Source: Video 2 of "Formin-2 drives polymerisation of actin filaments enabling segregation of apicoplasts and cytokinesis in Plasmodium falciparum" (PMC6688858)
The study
The authors express a fluorescent actin-binding chromobody in malaria parasites to see filamentous actin (F-actin) in living cells, check it with actin drugs and conditional gene deletion, and test what the actin nucleator Formin-2 does during growth inside the host cell.

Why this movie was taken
It is part of the basic description of the chromobody signal through the 48 h asexual blood cycle. It shows a live P. falciparum parasite inside a human red blood cell; the text ties it to ring and early trophozoite stages, and the linked figure to trophozoites about 20 h old. No drug or gene deletion is mentioned for this movie; the exact parental line is not stated. Left panel: CB-EME (green), actin chromobody fused to emerald, reporting F-actin, though unbound probe may also fluoresce. Right panel: brightfield of the same field. The printed clock runs from 0 to 19 s. Scale bar 5 µm.

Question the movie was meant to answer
Where is the F-actin signal in a young intracellular parasite, and does it change, if at all, over seconds?

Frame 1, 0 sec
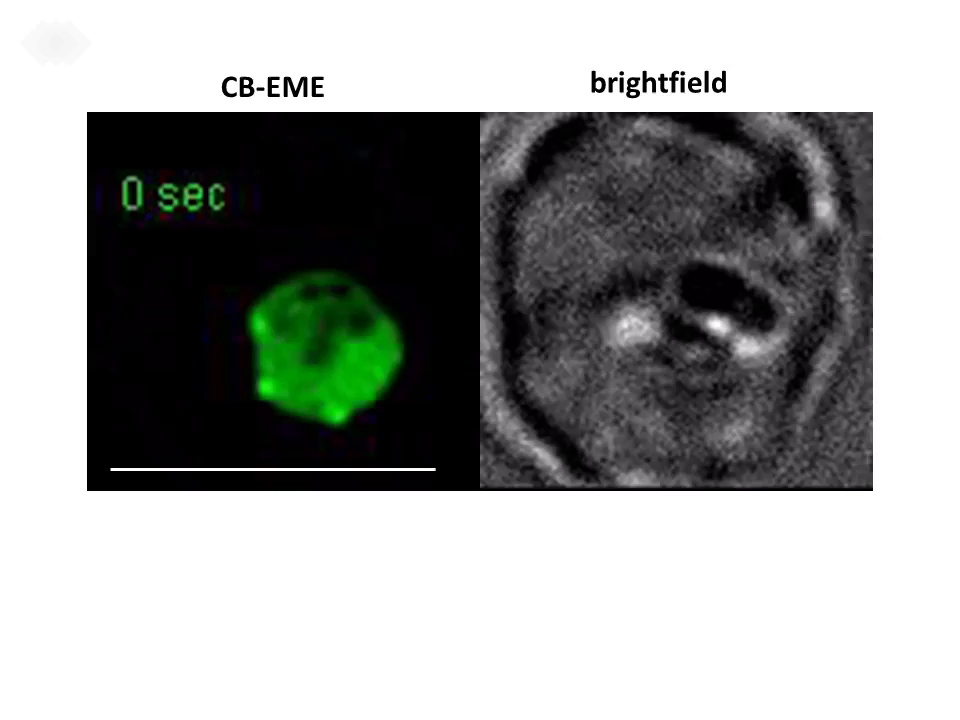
A young *Plasmodium falciparum* parasite is living inside a human red blood cell, enclosed in a parasitophorous vacuole, where it takes up and digests haemoglobin as it grows toward division. Its actin is unusual: in other work it forms mostly short, unstable filaments that conventional probes detect poorly, so the chromobody offers a way to follow F-actin in the living cell. Actin has been linked to haemoglobin uptake, vesicle traffic and apicoplast inheritance, and this movie asks whether filaments at this early stage rearrange within seconds.

At the start, the parasite is about 2.4 µm across, compact and slightly angular, occupying only part of its host. Chromobody fills much of its cytoplasm, probably as a mix of unbound probe and probe on fine filaments, and concentrates in three foci at the periphery, all on one side. Two of these foci sit at corners of the outline, suggesting local F-actin at or just beneath the surface, perhaps in small protrusions. The probe is sparse in several internal patches; those on the side away from the lowest focus roughly overlap a dark, refractile body in brightfield, probably the food vacuole with haemozoin. One frame cannot show whether the foci are stable or turning over.

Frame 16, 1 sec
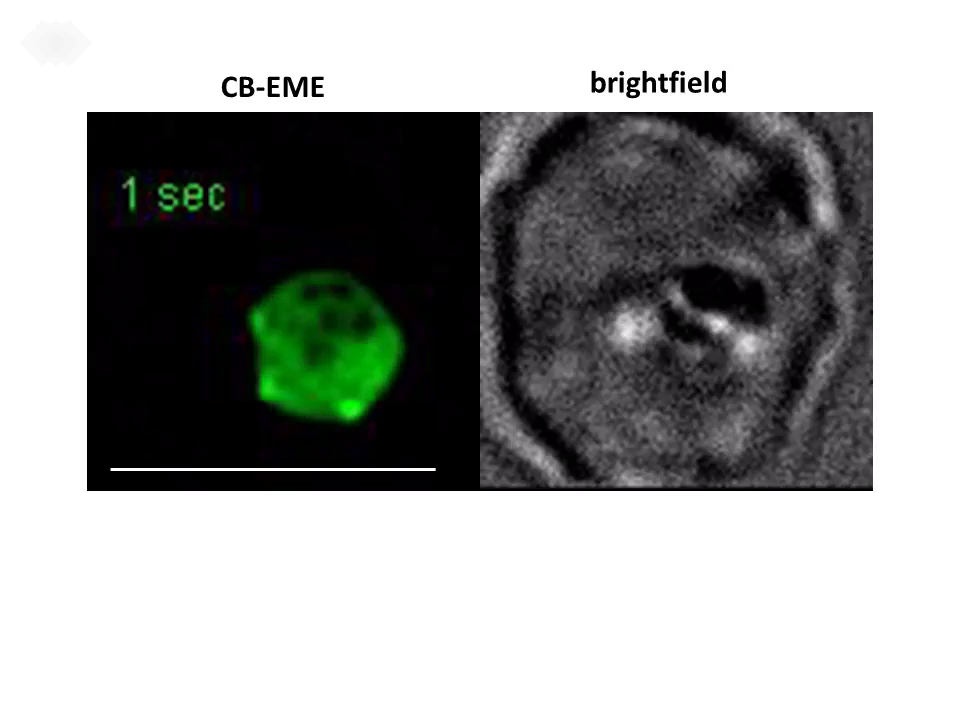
The parasite's peripheral F-actin signal is already changing within one second, and not equally at all sites. The lowest chromobody focus now sits about 0.2 µm farther along the edge, away from the other two, and looks broader and stronger. The corner of the outline at that site has shifted with it, consistent with actin linked to local surface shape, though which drives which is unclear. The other two foci stay nearly in place while the uppermost dims, so drift or rotation of the whole parasite is a poor explanation.

A filament cluster may be sliding along the cortex, or losing actin on one side while assembling on the other; a small tilt through the focal plane could contribute, and one step this small cannot separate these. Inside, the probe-poor patches shift slightly, and the dark refractile body changes outline in brightfield, perhaps because haemozoin is moving in the food vacuole, as is known from other live parasites.

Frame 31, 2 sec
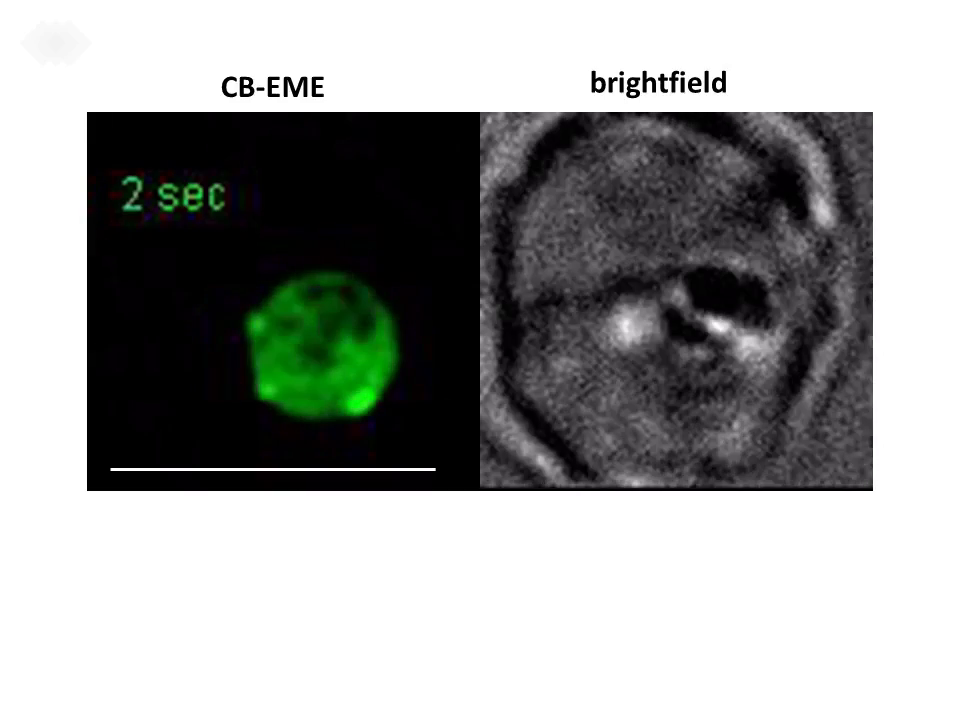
The lowest F-actin focus keeps travelling along the parasite's periphery in the same direction as before. It covers roughly another 0.2 µm in this second and lengthens along the edge, remaining the strongest chromobody signal in the cell. Two similar steps in a row make random jitter less likely, while the two foci on the other side hold both their places and their strength relative to the cell, again arguing against rotation of the whole parasite. Only one of the three sites is clearly remodelling in this second. Filaments may be assembling ahead of the moving focus and disassembling behind it, or a cluster may be carried along the cortex; tilt through focus could still alter brightness.

The parasite also rounds up, losing the corners beside the moving focus and on the neighbouring flank. Since the focus grows as its corner flattens, this weakens the earlier suggestion of a simple link between strong F-actin and a pointed surface. The probe-poor interior shifts again, while the probable food vacuole changes little.

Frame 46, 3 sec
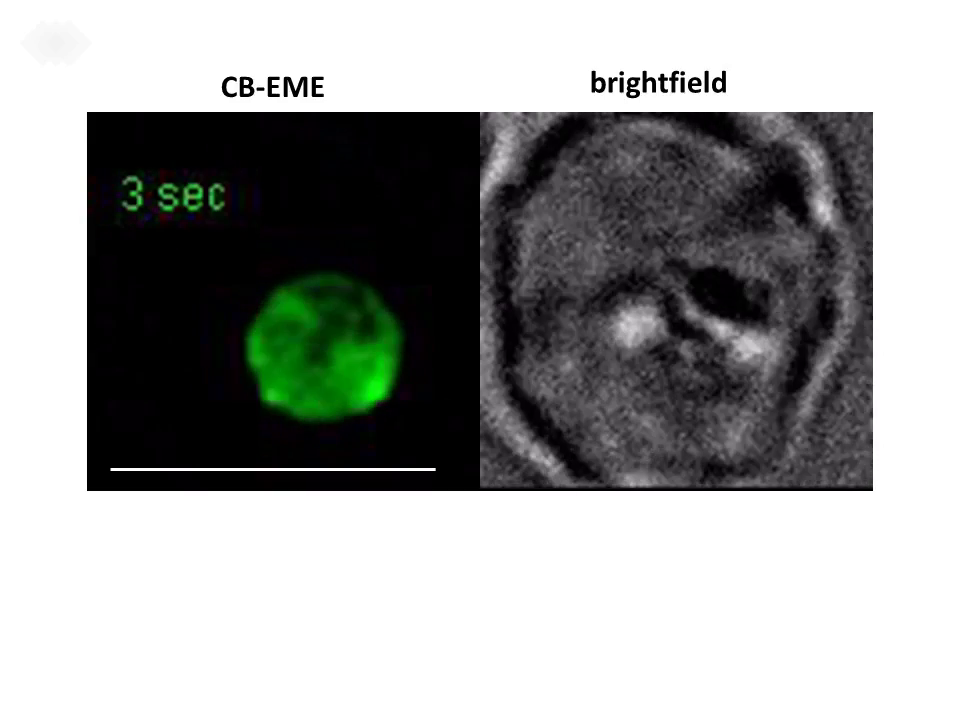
The parasite's leading F-actin focus moves on along the periphery in the same direction for a third second, covering about 0.3 µm, slightly faster than before. It also spreads into a streak that trails up the flank ahead of it, which fits filaments assembling along the cortex in that direction, or a cluster being drawn out by a motor such as a myosin. The uppermost focus leaves its corner, and a weak, elongated chromobody patch now lies about 0.4 µm along the same flank, toward the third focus. That cluster may have slid and spread, or been lost while other filaments assembled nearby; leaving the focal plane could also dim it.

The third focus persists but moves about 0.1 µm around the edge. All of these shifts run in the same sense, so some rotation of the parasite may contribute, making the earlier case against it weaker, yet the distances are unequal.

The surface becomes angular again near the third and leading foci, so shape and actin are still not simply coupled. Chromobody now fills part of the interior near the lost focus. In brightfield the probable food vacuole looks smaller and the host cell's dark fold changes too, so a shift in tilt or focus is plausible.

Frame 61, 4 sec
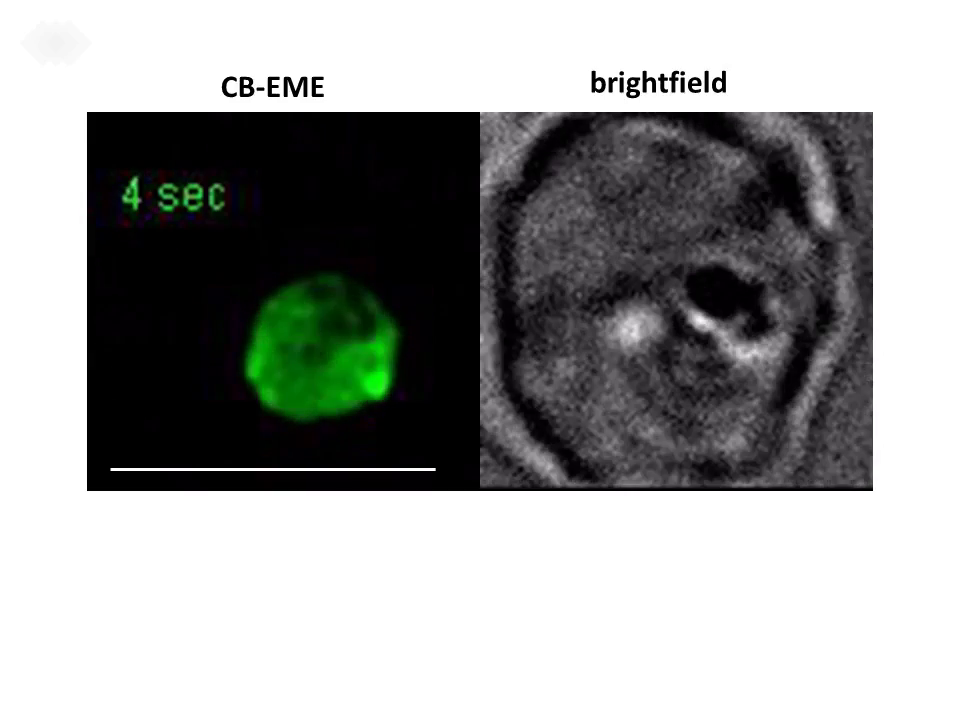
The parasite's leading F-actin focus slows and condenses: it moves only about 0.1 µm farther along the periphery, and the chromobody signal gathers into a compact spot just inside the edge, with a fainter band still running up the flank ahead. Filaments may be bundling or pausing at this site after the faster travel.

The third focus fades from its corner, while the weak flank patch seen last second strengthens and moves about 0.2 µm toward it, in the same sense as the leading focus. This could be loss at one site and assembly at another, or the former uppermost cluster still sliding along the cortex. The sites therefore mostly drift around the edge in one sense but gain and lose signal separately, and the probe-poor interior does not turn with them, so simple in-plane rotation explains only part of this at most.

The parasite's outline flattens or dips slightly below the leading focus and stays angular above it, perhaps from local cortical tension. The main probe-poor area now overlaps the probable food vacuole more clearly. The vacuole looks darker and larger again, so last second's apparent shrinkage was probably tilt, focus or moving haemozoin.

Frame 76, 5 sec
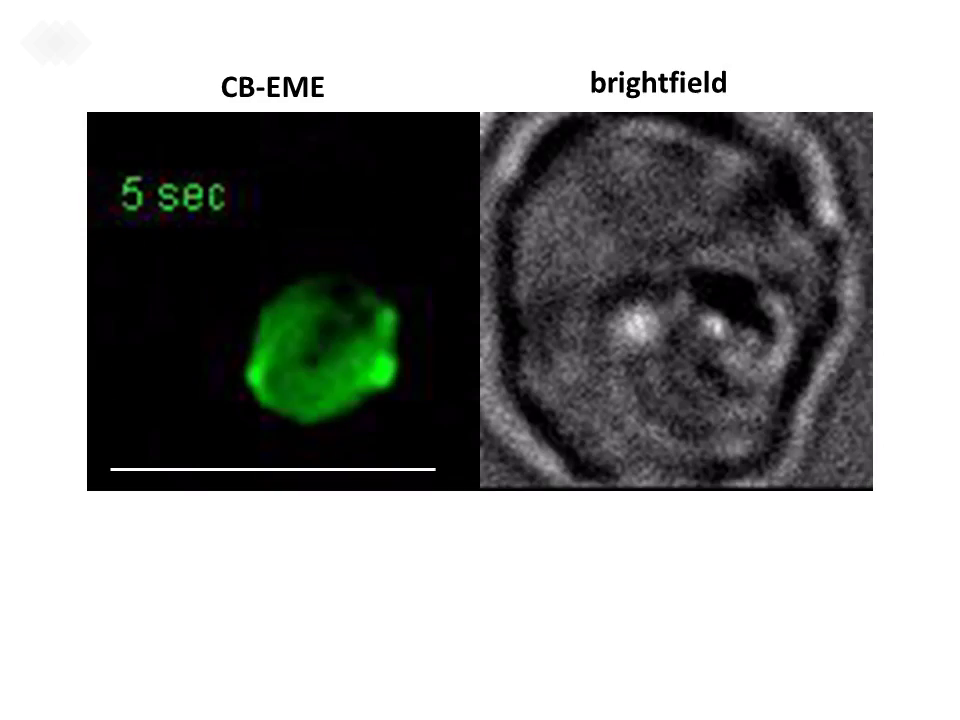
The parasite now gathers its peripheral F-actin into three compact sites. The leading focus resumes its advance by about 0.2 µm and grows brighter and broader. The fainter band ahead of it resolves into a separate focus about 0.8 µm farther along, beside the probable food vacuole. Filaments may be assembling or bundling at both ends of the band while the stretch between loses them, although a cluster could also have split.

On the opposite flank, last second's elongated chromobody signal condenses into a bright spot about 0.2 µm back toward the earlier corner. That signal was therefore probably a cluster shifting or spreading, rather than lasting replacement of one site by another. Both flanks now move in the same sense, so some rotation is possible.

The surface bulges or points at all three foci, with a shallow dip between the two neighbours. This revives a link between F-actin and local protrusion, perhaps through membrane pushing or cortical tension. The probable food vacuole becomes wedge-shaped in brightfield, from deformation, moving haemozoin or tilt.

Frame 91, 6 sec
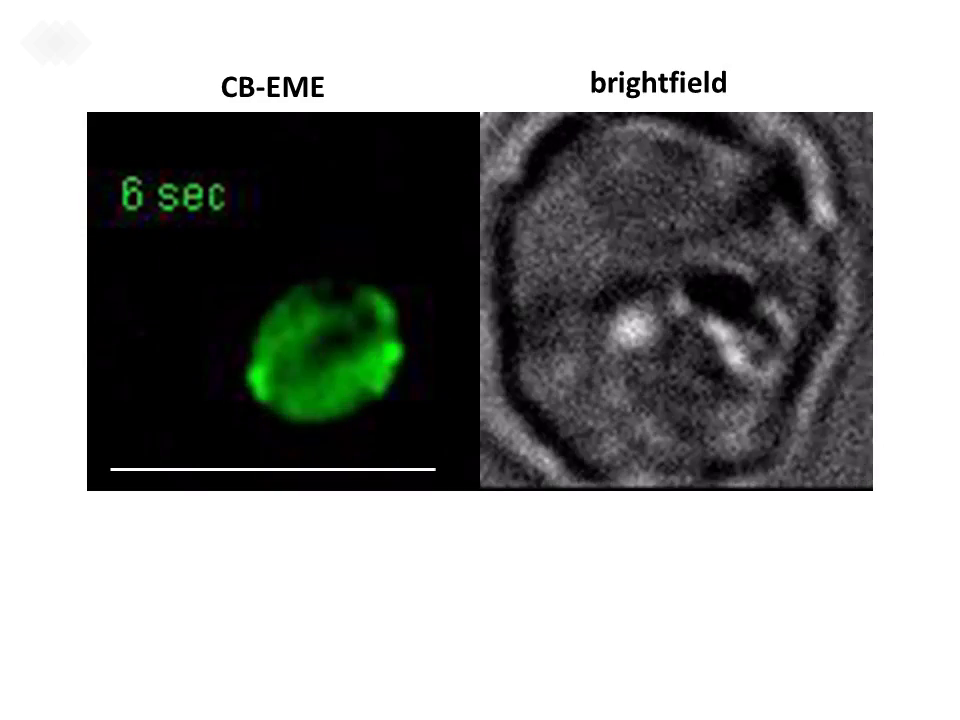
The parasite carries its leading F-actin focus about 0.3 µm farther along the periphery, to a more pointed bulge, while dimmer chromobody signal trails along the edge behind it. Filaments may be assembling ahead faster than they are lost behind, or a cluster may be stretching as it is pulled along the cortex. The focus beside the probable food vacuole shifts about 0.2 µm in the same sense but loses its compact form, becoming a weaker arc around a probe-poor pocket. The opposite focus stays bright and moves less than 0.1 µm, also in that sense. A rigid rotation would carry all three sites through the same angle, so these unequal distances and changing shapes point mainly to local remodelling, or to flow along the cortex that differs between flanks.

The probe-poor interior widens and reaches the edge near the probable food vacuole, which becomes more compact in brightfield while a bright streak lengthens beside it. The vacuole or its haemozoin has probably turned, displacing cytoplasm, though tilt could produce the same change.

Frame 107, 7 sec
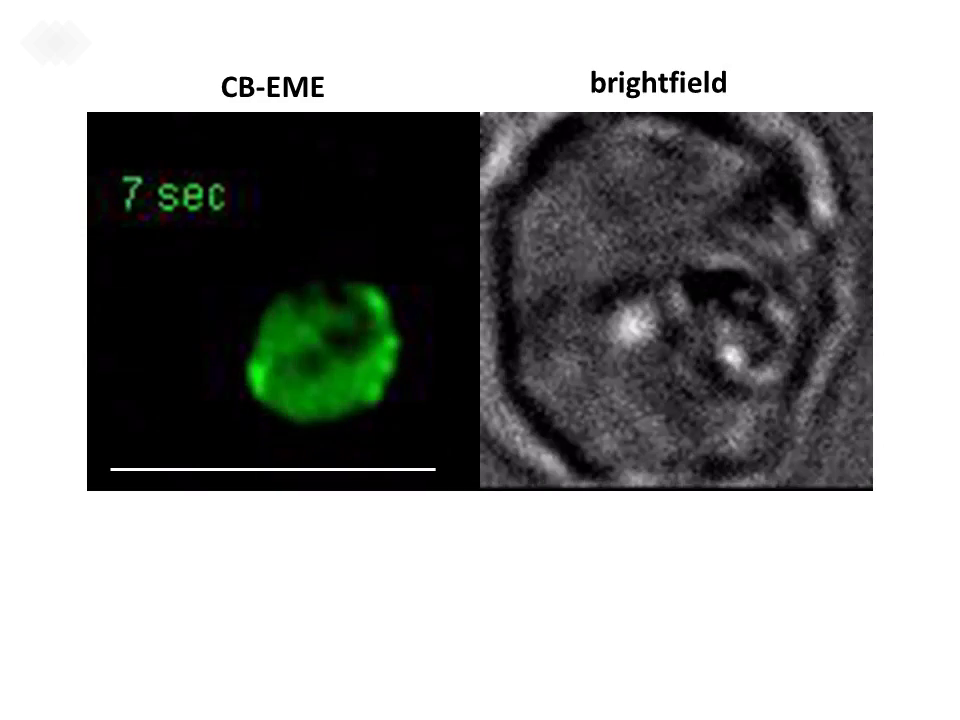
The parasite's leading F-actin cluster now breaks up: its single strong chromobody focus becomes a row of weaker spots spread over about 0.7 µm of the same flank. Filaments have probably disassembled or been severed in the main cluster while smaller groups persist or assemble along the cortex, though partial loss of focus would also dim it. The foremost spot lies only about 0.1–0.2 µm farther along. The arc beside the probable food vacuole brightens again into an elongated focus, so not all sites are weakening together. The opposite focus barely moves, which makes shared rotation less convincing than last second.

The pointed bulge flattens as its focus weakens, consistent with F-actin supporting local protrusion, although earlier steps did not always show this pairing. Inside, a second probe-poor patch separates from the one near the vacuole. The vacuole's dark body becomes ragged in brightfield and the adjacent bright streak shrinks to a spot, probably because haemozoin turned or the parasite tilted.

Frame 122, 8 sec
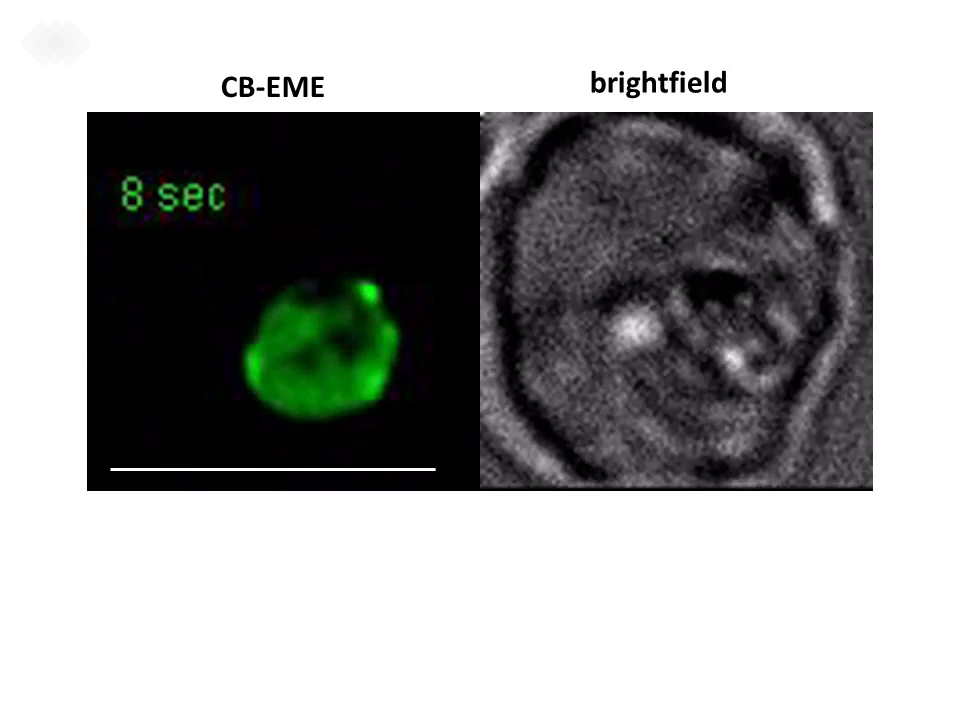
The parasite now concentrates cortical F-actin beside the probable food vacuole. There, last second's elongated chromobody focus condenses into a compact spot about 0.2 µm farther along the edge and becomes the brightest site in the cell. Filaments have probably bundled or assembled at its forward end while being lost behind, though a cluster contracting as it is pulled along the cortex would look similar. The surface forms a sharp corner at this spot, with a shallow dip behind it, again pairing strong F-actin with local protrusion.

On the same flank, the row of small spots resolves into a broad patch at its rear and a weaker one ahead. The breakup was therefore a redistribution at least as much as a net loss. The opposite focus becomes thinner and shifts about 0.2 µm in the opposite rotational sense, so in-plane rotation cannot explain both flanks; slight drift or tilt may contribute. The vacuole's dark body becomes more compact, probably as haemozoin turns.

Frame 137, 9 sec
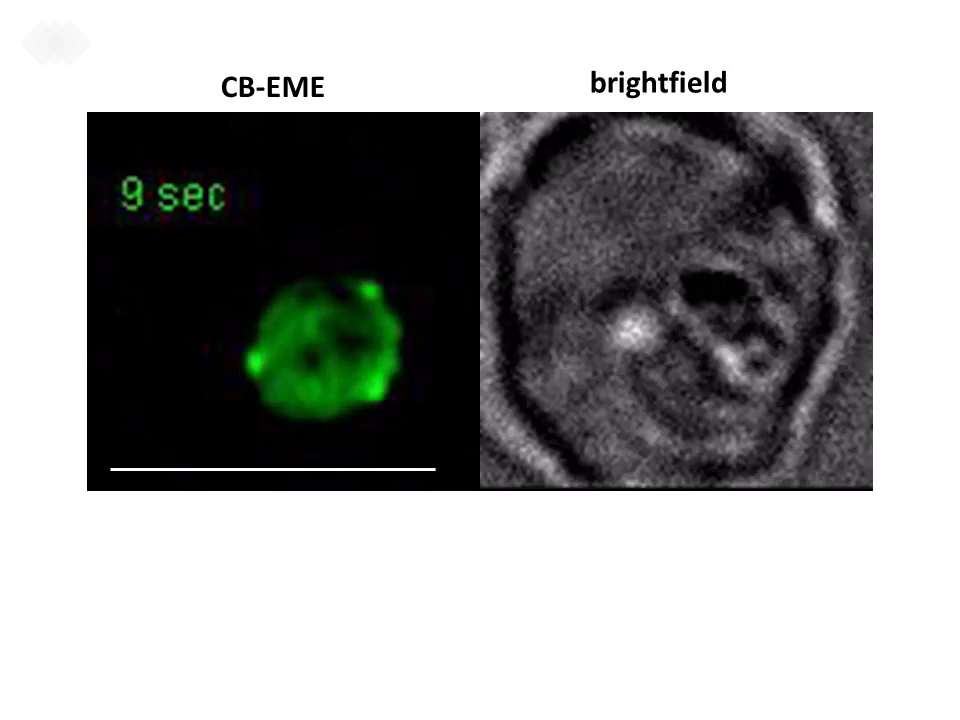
The parasite now remodels its cortical F-actin mostly in place. On the flank opposite the vacuole, last second's thin chromobody arc condenses into a bright spot on a small outward bump. The broad rear patch on the other flank also tightens at its trailing end and brightens at a corner, while the weaker patch ahead breaks into faint spots along a scalloped edge. Filaments have probably bundled or assembled at these two sites, again pairing strong F-actin with local protrusion.

The focus beside the probable food vacuole holds its position but shrinks and dims, so last second's strongest site was short-lived. Little rotation is evident. Better focus could sharpen the spots, but would not easily explain one weakening as two strengthen.

Inside, the second probe-poor patch, already separate from the vacuole-side region at 7 s, stays nearly in place and becomes a smaller, darker, round pocket; it could be the nucleus, a vesicle or another organelle. The vacuole's dark body enlarges and smooths in brightfield, from moving haemozoin or slight tilt.

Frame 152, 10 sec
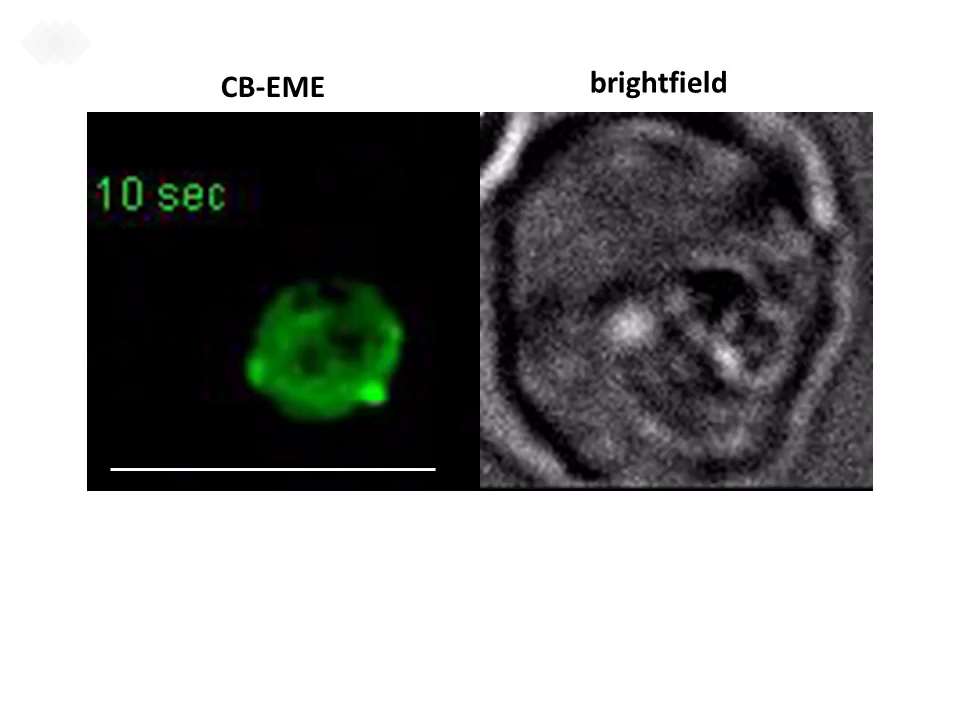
The parasite now concentrates its cortical F-actin at one dominant site. On the flank where the leading cluster broke up, the rear patch contracts into a compact, very bright chromobody spot on a small, sharp protrusion, moving hardly at all. Filaments have probably bundled or assembled in place, perhaps helping to push or hold the membrane outward.

The focus beside the probable food vacuole, already dimming, is no longer distinguishable. Having first stood out at 5 s, it persisted for only about five seconds, which fits rapid filament turnover, although it could have left the focal plane. The opposite focus also weakens and shifts about 0.1 µm along the edge as its bump flattens, again pairing less F-actin with less protrusion.

Small probe-poor pockets now lie beneath the surface near the lost focus, while the round pocket seen last second stays separate and nearly in place but is less dark. The vacuole's dark body becomes smaller and ragged in brightfield, probably from moving haemozoin or tilt.

